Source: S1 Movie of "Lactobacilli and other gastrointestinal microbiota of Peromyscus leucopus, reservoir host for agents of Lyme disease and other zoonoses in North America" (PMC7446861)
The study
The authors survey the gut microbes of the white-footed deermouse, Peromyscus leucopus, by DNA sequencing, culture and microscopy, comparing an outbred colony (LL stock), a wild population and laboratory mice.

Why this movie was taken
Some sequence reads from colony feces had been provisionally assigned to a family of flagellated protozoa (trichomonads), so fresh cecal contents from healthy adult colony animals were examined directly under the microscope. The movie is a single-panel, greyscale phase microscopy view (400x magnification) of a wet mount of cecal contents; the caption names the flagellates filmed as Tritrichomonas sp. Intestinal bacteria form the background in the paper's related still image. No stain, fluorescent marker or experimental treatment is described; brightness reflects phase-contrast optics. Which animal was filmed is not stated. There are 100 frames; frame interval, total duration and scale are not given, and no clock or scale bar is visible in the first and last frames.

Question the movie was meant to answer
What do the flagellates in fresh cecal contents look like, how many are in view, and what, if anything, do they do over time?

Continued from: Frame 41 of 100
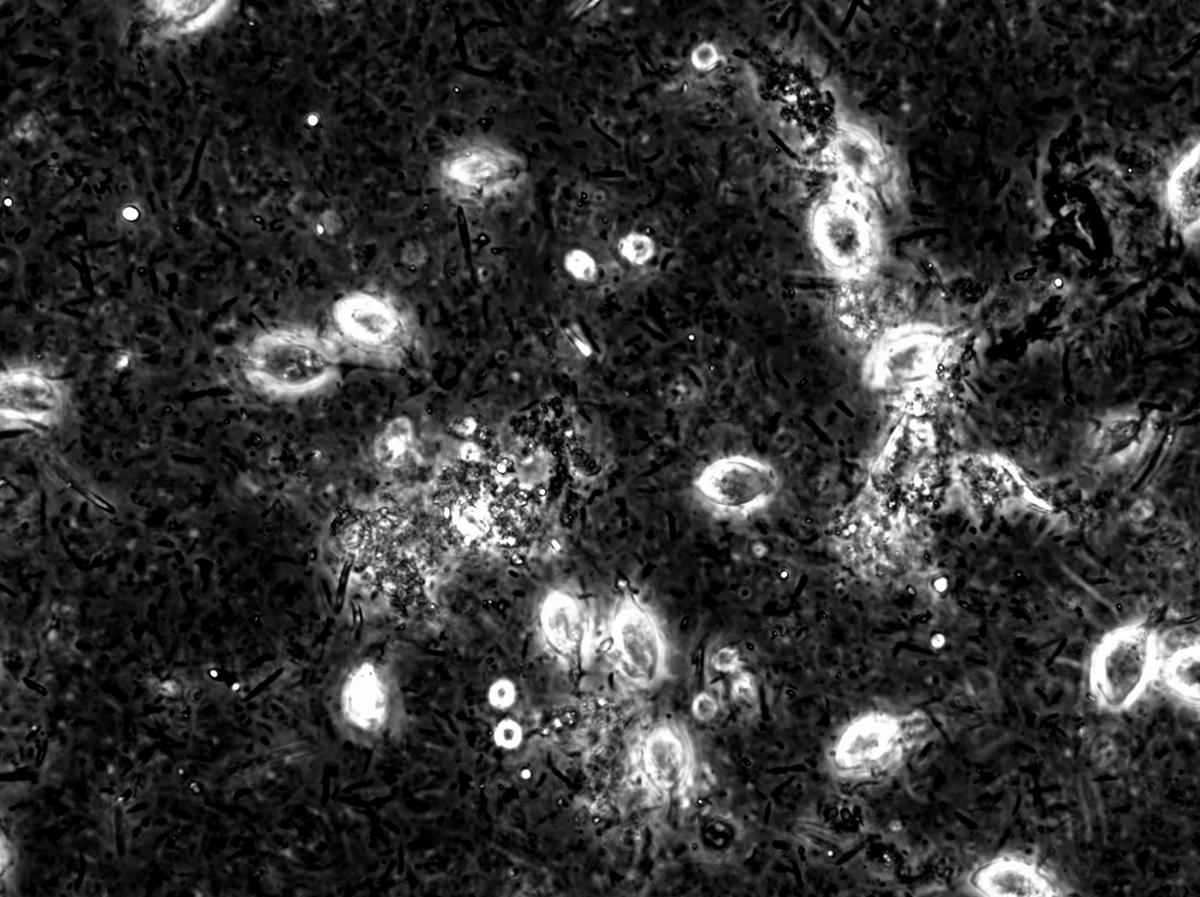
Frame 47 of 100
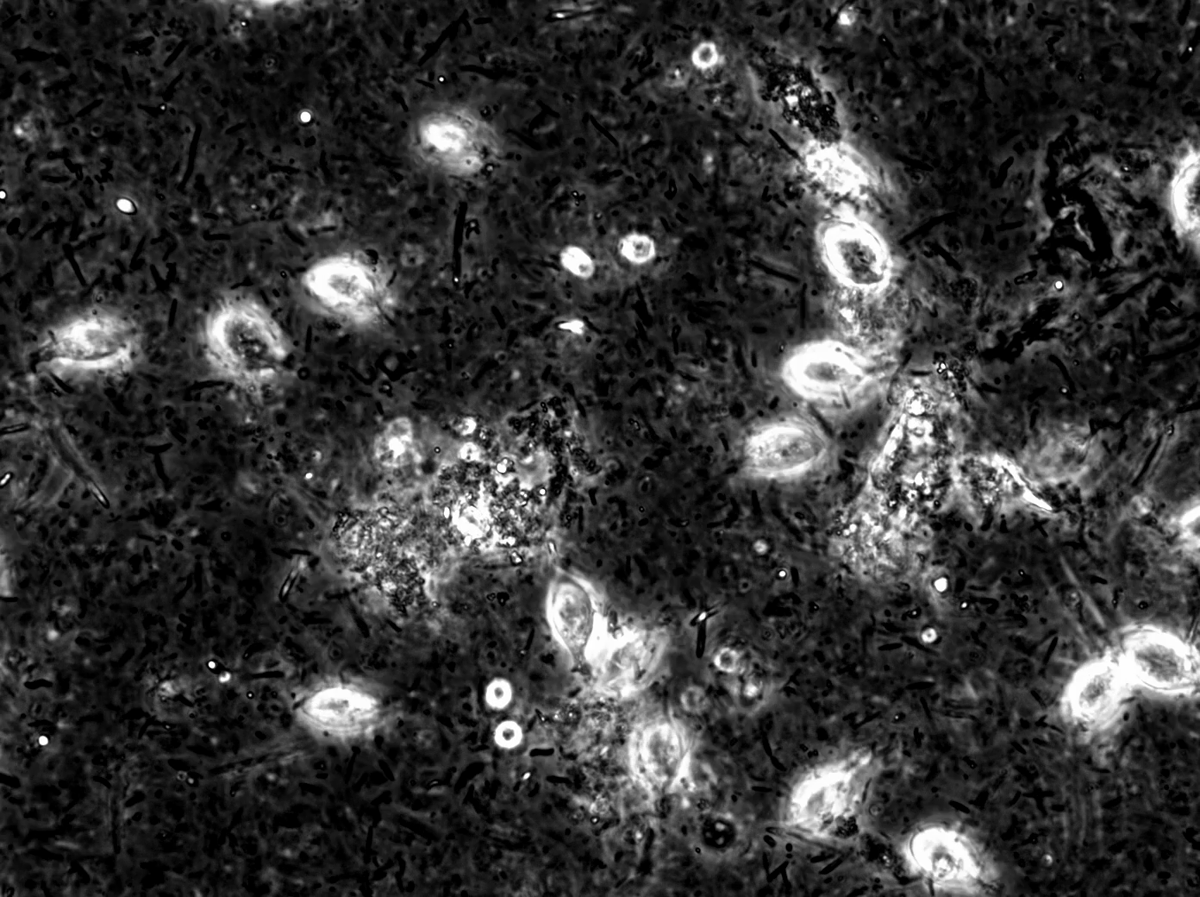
The flagellates' contacts keep proving reversible. The left-moving pair has come fully apart: leader and follower are now two plump cells with a clear gap and no strand between them, so their earlier link was probably temporary sticking rather than a division bridge.

Below the clump, the right-hand cell slid down, swung its tip out toward a dark rod, then moved back left under its neighbour. The rod stayed behind, so the cell either shed it or only brushed it; if shed, sticking at the tip can be undone. The cell long held against the right-hand debris also pulled free, heading left with its narrow end trailing.

The lemon-shaped cell, approaching it from the left, now shows a dark spike behind it, probably its axostyle. It therefore also travels with its posterior end trailing, although its front tapers too.

The compact, bright lower-left cell is elongated again, supporting a temporary tilt. The upper-right pair's lower member still merely pivots.

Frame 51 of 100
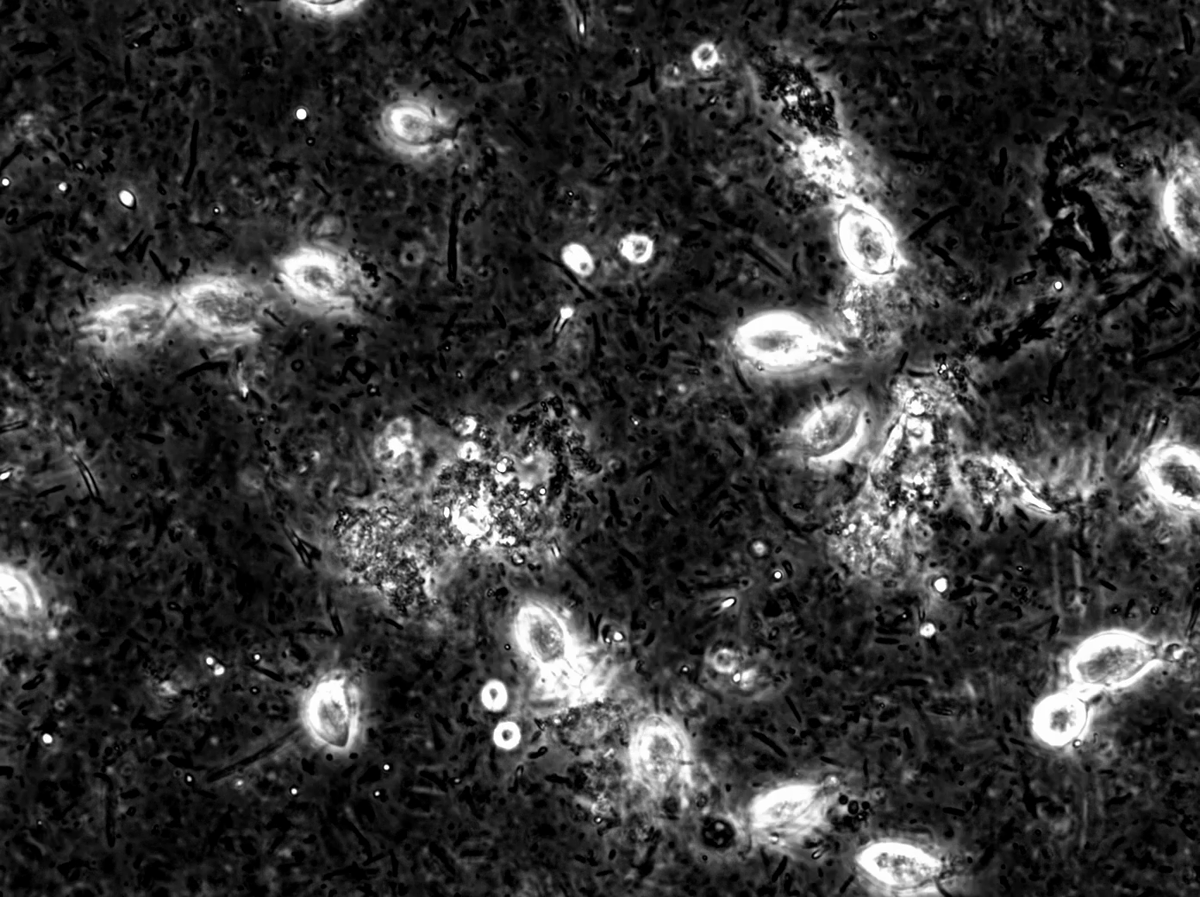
Two flagellates at the lower right now look most like a cell finishing division, but sticky contact remains the likelier reading. Their touching bodies slid left and drew apart until only a narrow, dark-beaded junction remained. The two entered the field one behind the other, and the leader already trailed a dark tuft before its follower was in view. The bead at the junction is therefore probably the leader's own axostyle tip with debris, now lying against its partner. The follower carries its own beaded tip at its far end, so each cell looks complete. They were in contact or nearly so when they appeared, so division is not excluded.

The lower-left cell turned through about a right angle, passing through a compact outline before elongating again, which supports tilting during turns rather than lasting rounding. On the left, the former leader of the pair that broke up met a newcomer swimming the other way, forming a row of three by convergence.

The lemon-shaped cell moved right to the debris with its tapered front leading. It now shows a scalloped bright margin, consistent with an undulating membrane. The neighbour leaving that debris clearly trails its tip.

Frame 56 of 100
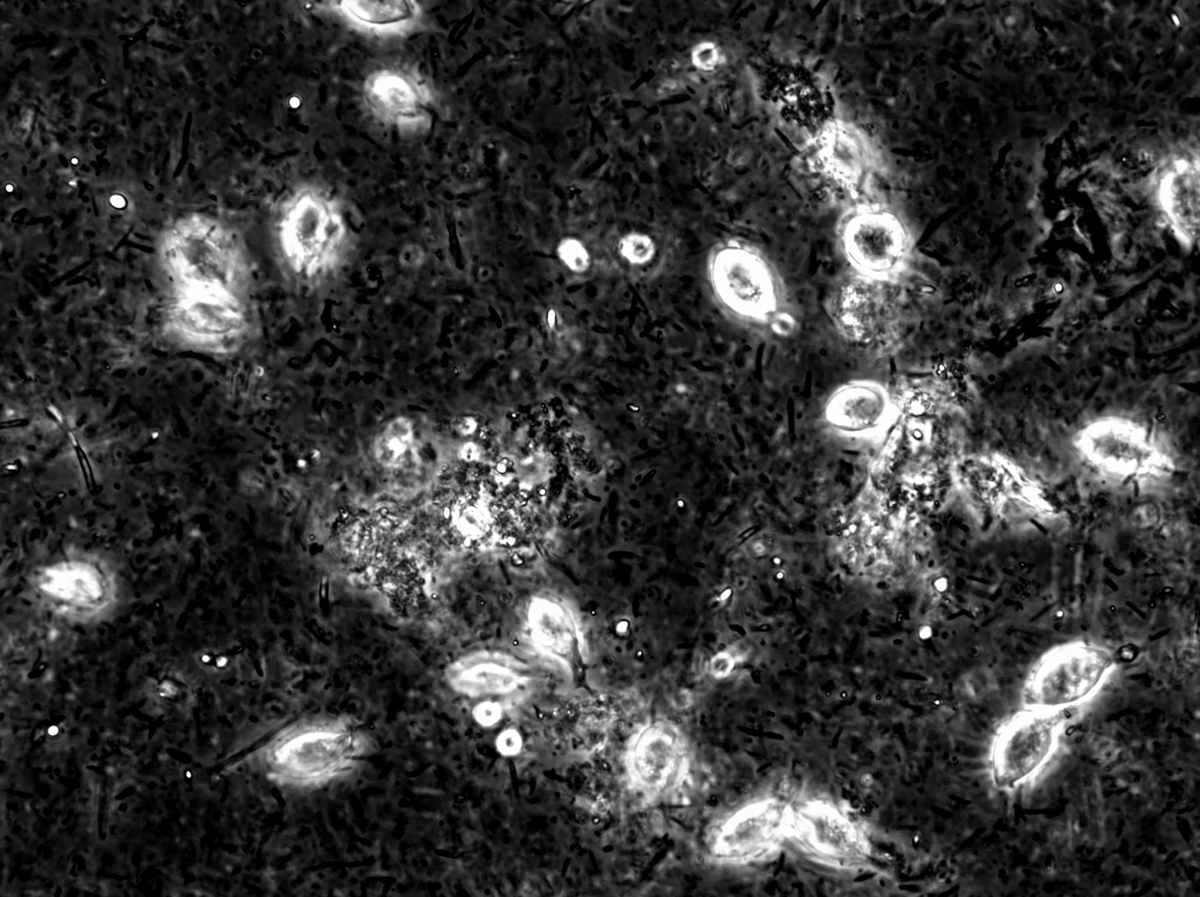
The lower-right flagellates now look less like dividing daughters. The lower cell swung from a compact, end-on outline to full length and briefly showed its own dark-beaded narrow end, lying along its neighbour's flank. Both tips point the same way, so these are probably two complete cells stuck or sliding in tandem, though they still touch and I did not see them meet.

At the bottom, a clearer case of convergence: one swimmer travelled left into another that was turning, forming a near mirror-image "pair" from two whole cells. On the left, the former leader and the newcomer slid over each other and swung into an upright stack, while the third member turned aside.

Below the clump, the lower cell slipped out from under its neighbour and nudged a small round body, exposing the neighbour's debris-tipped posterior end. The cell leaving the right-hand debris carries a round bead at its trailing tip, again suggesting stickiness. The lemon-shaped cell became compact against that debris, probably by tilting.

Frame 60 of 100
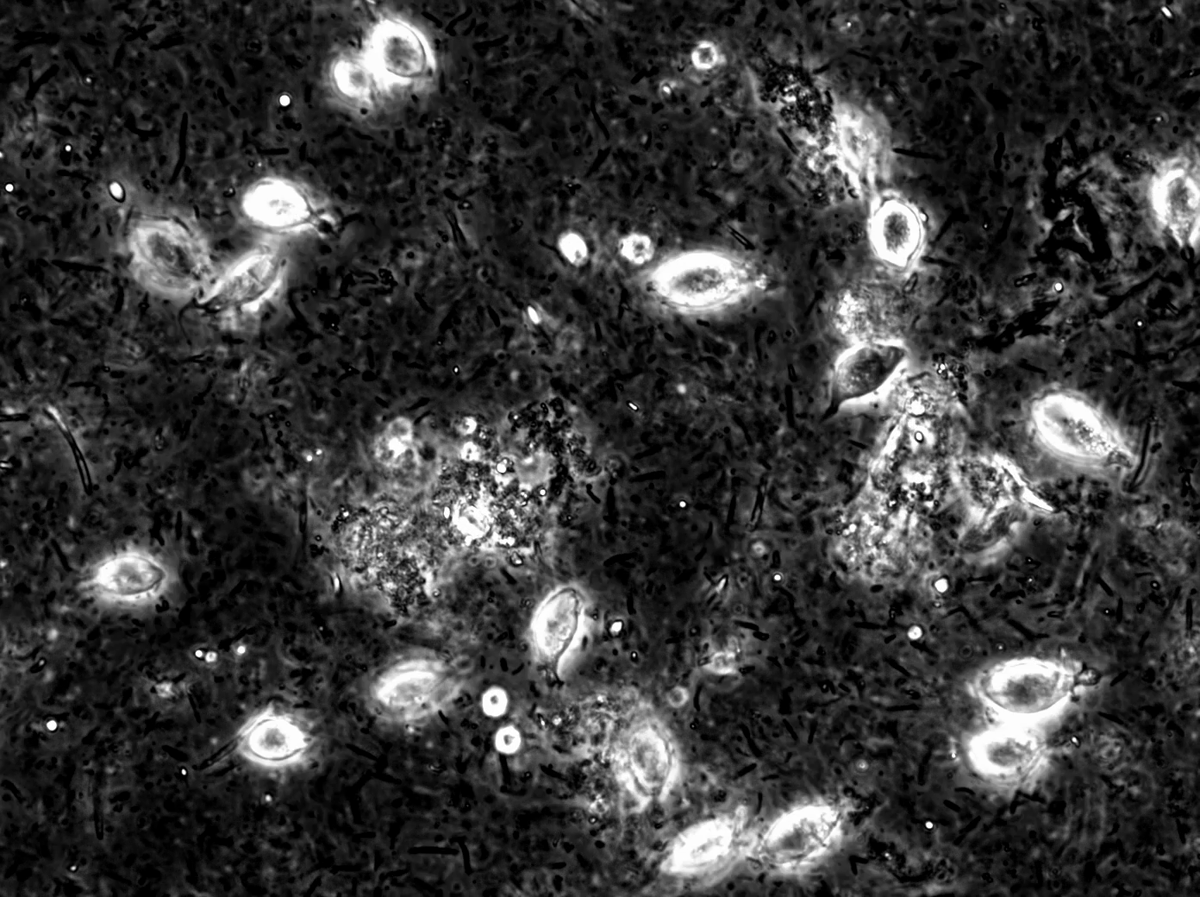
The flagellates again pull apart and regroup, and the lemon-shaped cell gives the clearest look yet at the body plan. It swung from its compact outline back to full length against the right-hand debris, supporting tilting over rounding. It now lies flatter, with granular contents (perhaps food vacuoles or hydrogenosomes) and a dark-beaded spike, probably the axostyle tip, pointing away from the debris.

The mirror-image pair at the bottom separated into two whole cells, so it was a brief contact. At the top, a cell swam in from the edge and slid against a compact neighbour, while on the left the third member of the former row moved back toward the other two, trailing a dark-tipped tail. The lower-right pair still touches; the upper cell swung level above its partner, so division there remains unproven.

The cell that left the debris turned and no longer shows its bead, either shed or out of focus. A slender dark flagellate appeared beneath that debris, probably from another depth.

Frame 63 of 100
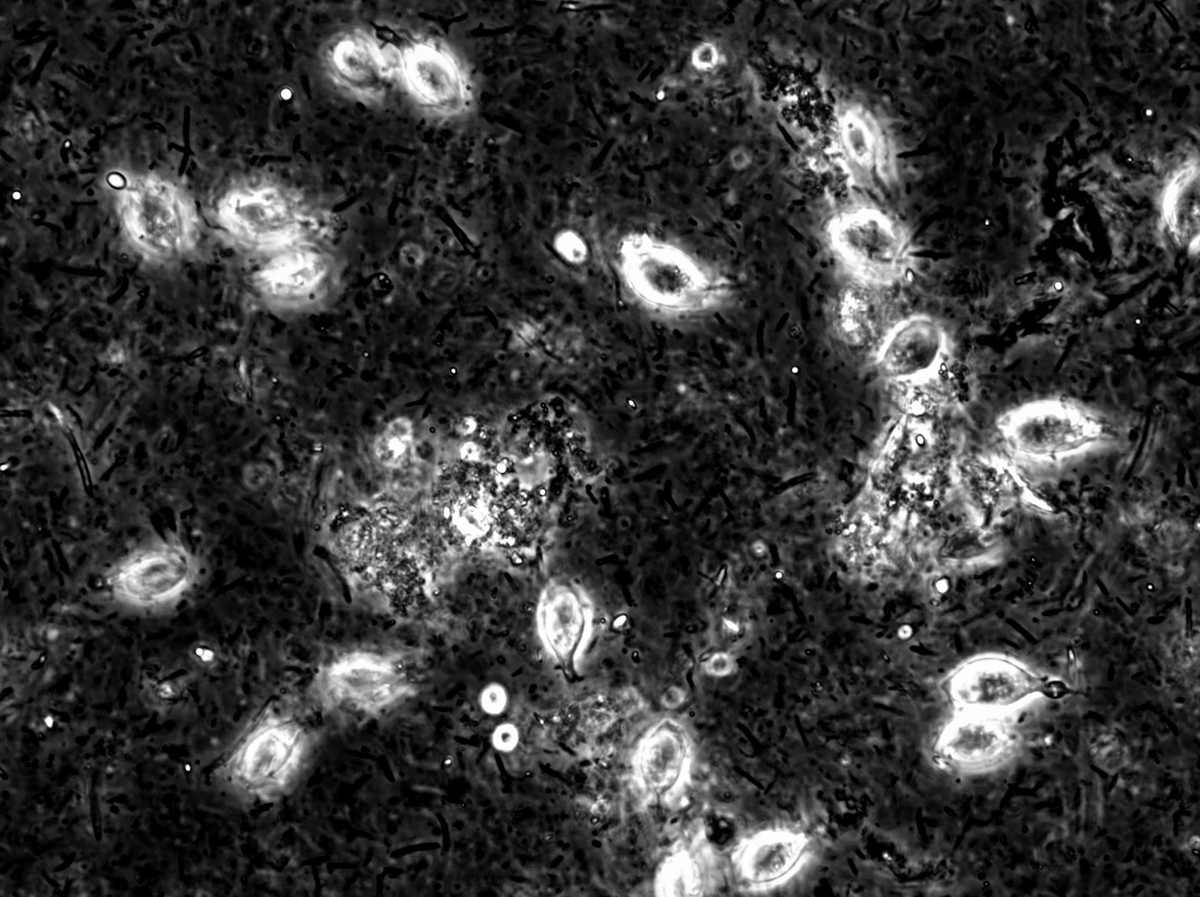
The flagellates are pulling forward while particles stay fixed to their rear ends, clearest in the lower-right pair. As both cells slide left in contact, the upper one reveals a tapering neck, a round bead and a thin spike beyond it. The bead therefore sits partway along the projecting axostyle, as if stuck or skewered there, and is not a strand joining two daughters. Small granules now lie at the lower cell's leading end, probably material it is pushing along rather than a second spike. Division remains unproven.

Near the center, one flagellate advances blunt end first onto a small round body, whose outline merges with its leading margin. This could be early engulfment, but overlap or pushing would look the same.

The top pair slid into overlap and then parted into two whole cells. To the right of the debris, a large flagellate that came in from the right edge swung its tip up and moved left toward it, leaving the nearby dark rod behind. The lemon-shaped cell, on the debris's upper side, shortened to a rounder outline as it moved right, probably by tilting. The slender dark flagellate beneath the debris slid on leftward.

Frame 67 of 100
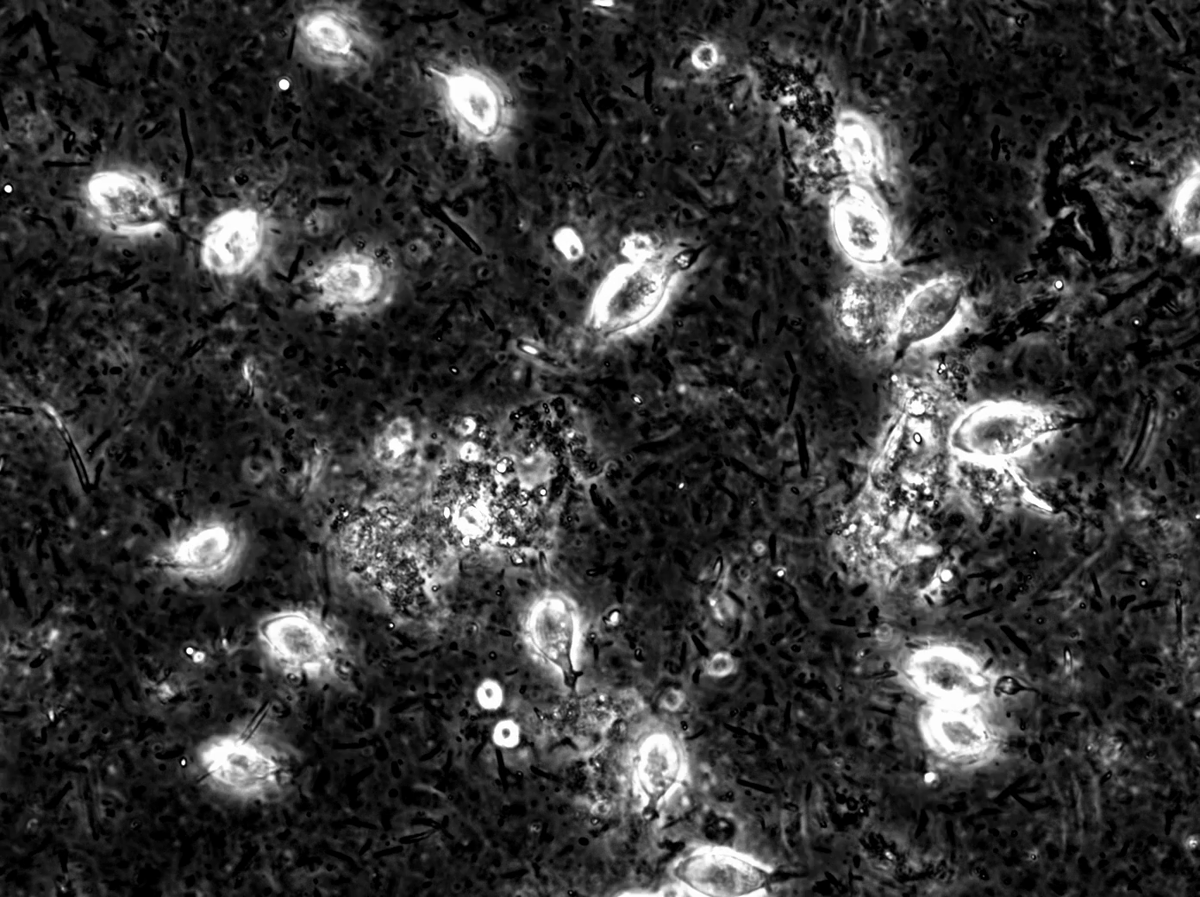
The flagellates are dispersing from their crowds, and the possible engulfment near the center now looks wrong. That cell swung through a large turn, and the small round body reappeared intact beside its flank, so the merged outlines were probably overlap. Its rear now ends in a beaded spike.

The bead on the lower-right upper cell moved left with it, spike still projecting beyond, which supports attachment to that cell's axostyle. Its partner turned to a compact outline and left behind the particle at its leading end, but stayed in contact, so their relationship is unresolved.

At the top, the former pair swam apart, the right-hand cell trailing a pointed tip. On the left, the cluster of three spread into separate whole cells, as expected of independent swimmers.

The large newcomer drove its blunt end into the right-hand debris with its spike trailing; this could be grazing or obstruction. The lemon-shaped cell above it elongated again as it swam up and away, its dark tip trailing, which favours a temporary tilt. The slender dark flagellate continued down and left beneath the debris.

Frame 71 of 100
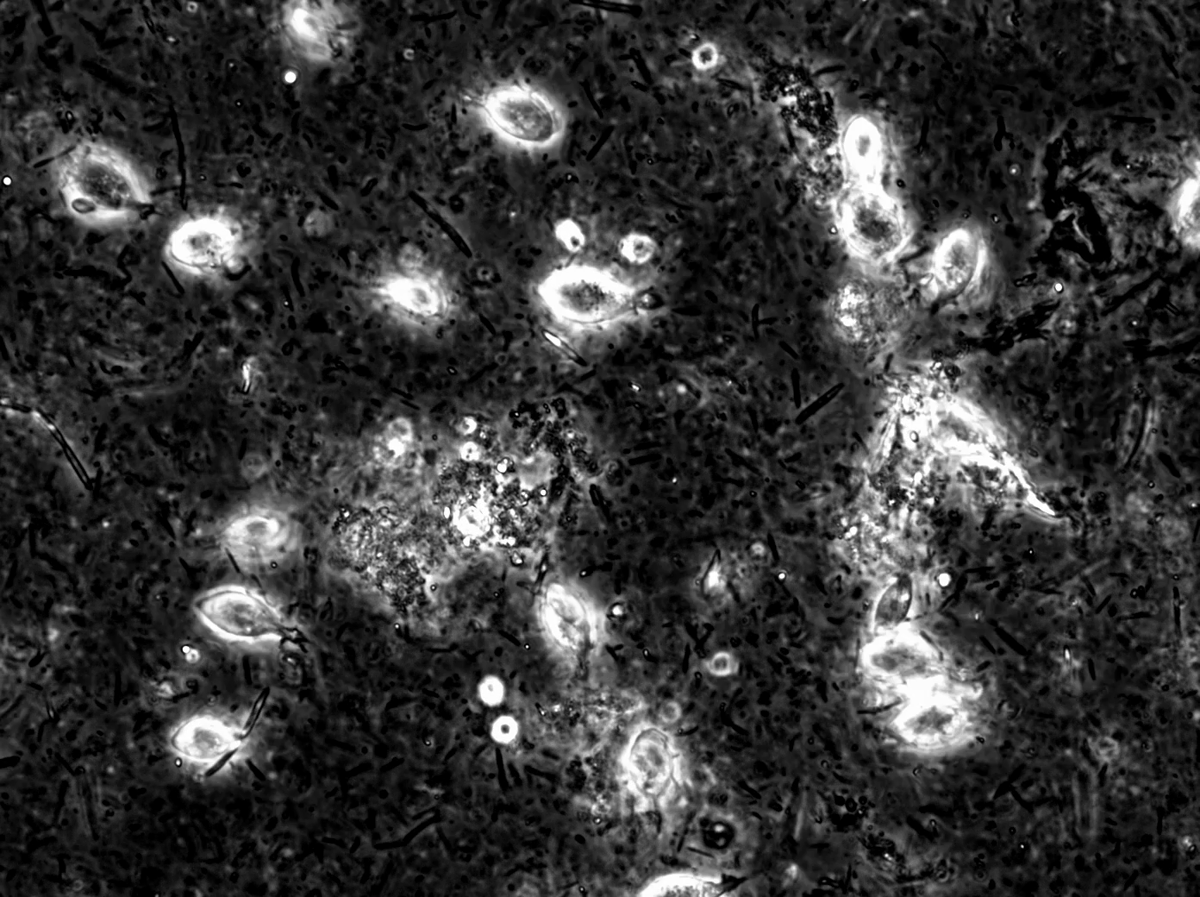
The flagellates continue swimming apart while their rear tips carry material along. The cell at the lower left shows it best: it moves left blunt end first, its body tapering into a narrow tip with a dark tuft attached, probably debris caught on the axostyle.

Near the center, the cell once suspected of engulfing a small round body swung level and moved left, still with a bead at its rear. Both round bodies remain intact outside it, further weakening the engulfment reading.

The large newcomer at the right-hand debris first held against it, then swung to lie along its sloping edge, where its outline now merges with the debris. It has probably slid over or under it; a soft body deforming is also possible. The lemon-shaped cell swam on upward, clear of the debris.

The lower-right pair moved up and left still in contact, and the slender dark flagellate came out from under the debris to meet its upper cell. The beaded spike is no longer distinguishable, so shedding cannot be told from tilting. Two left-side cells blurred as they moved right, one then turning compact and bright, consistent with depth changes and tilting.

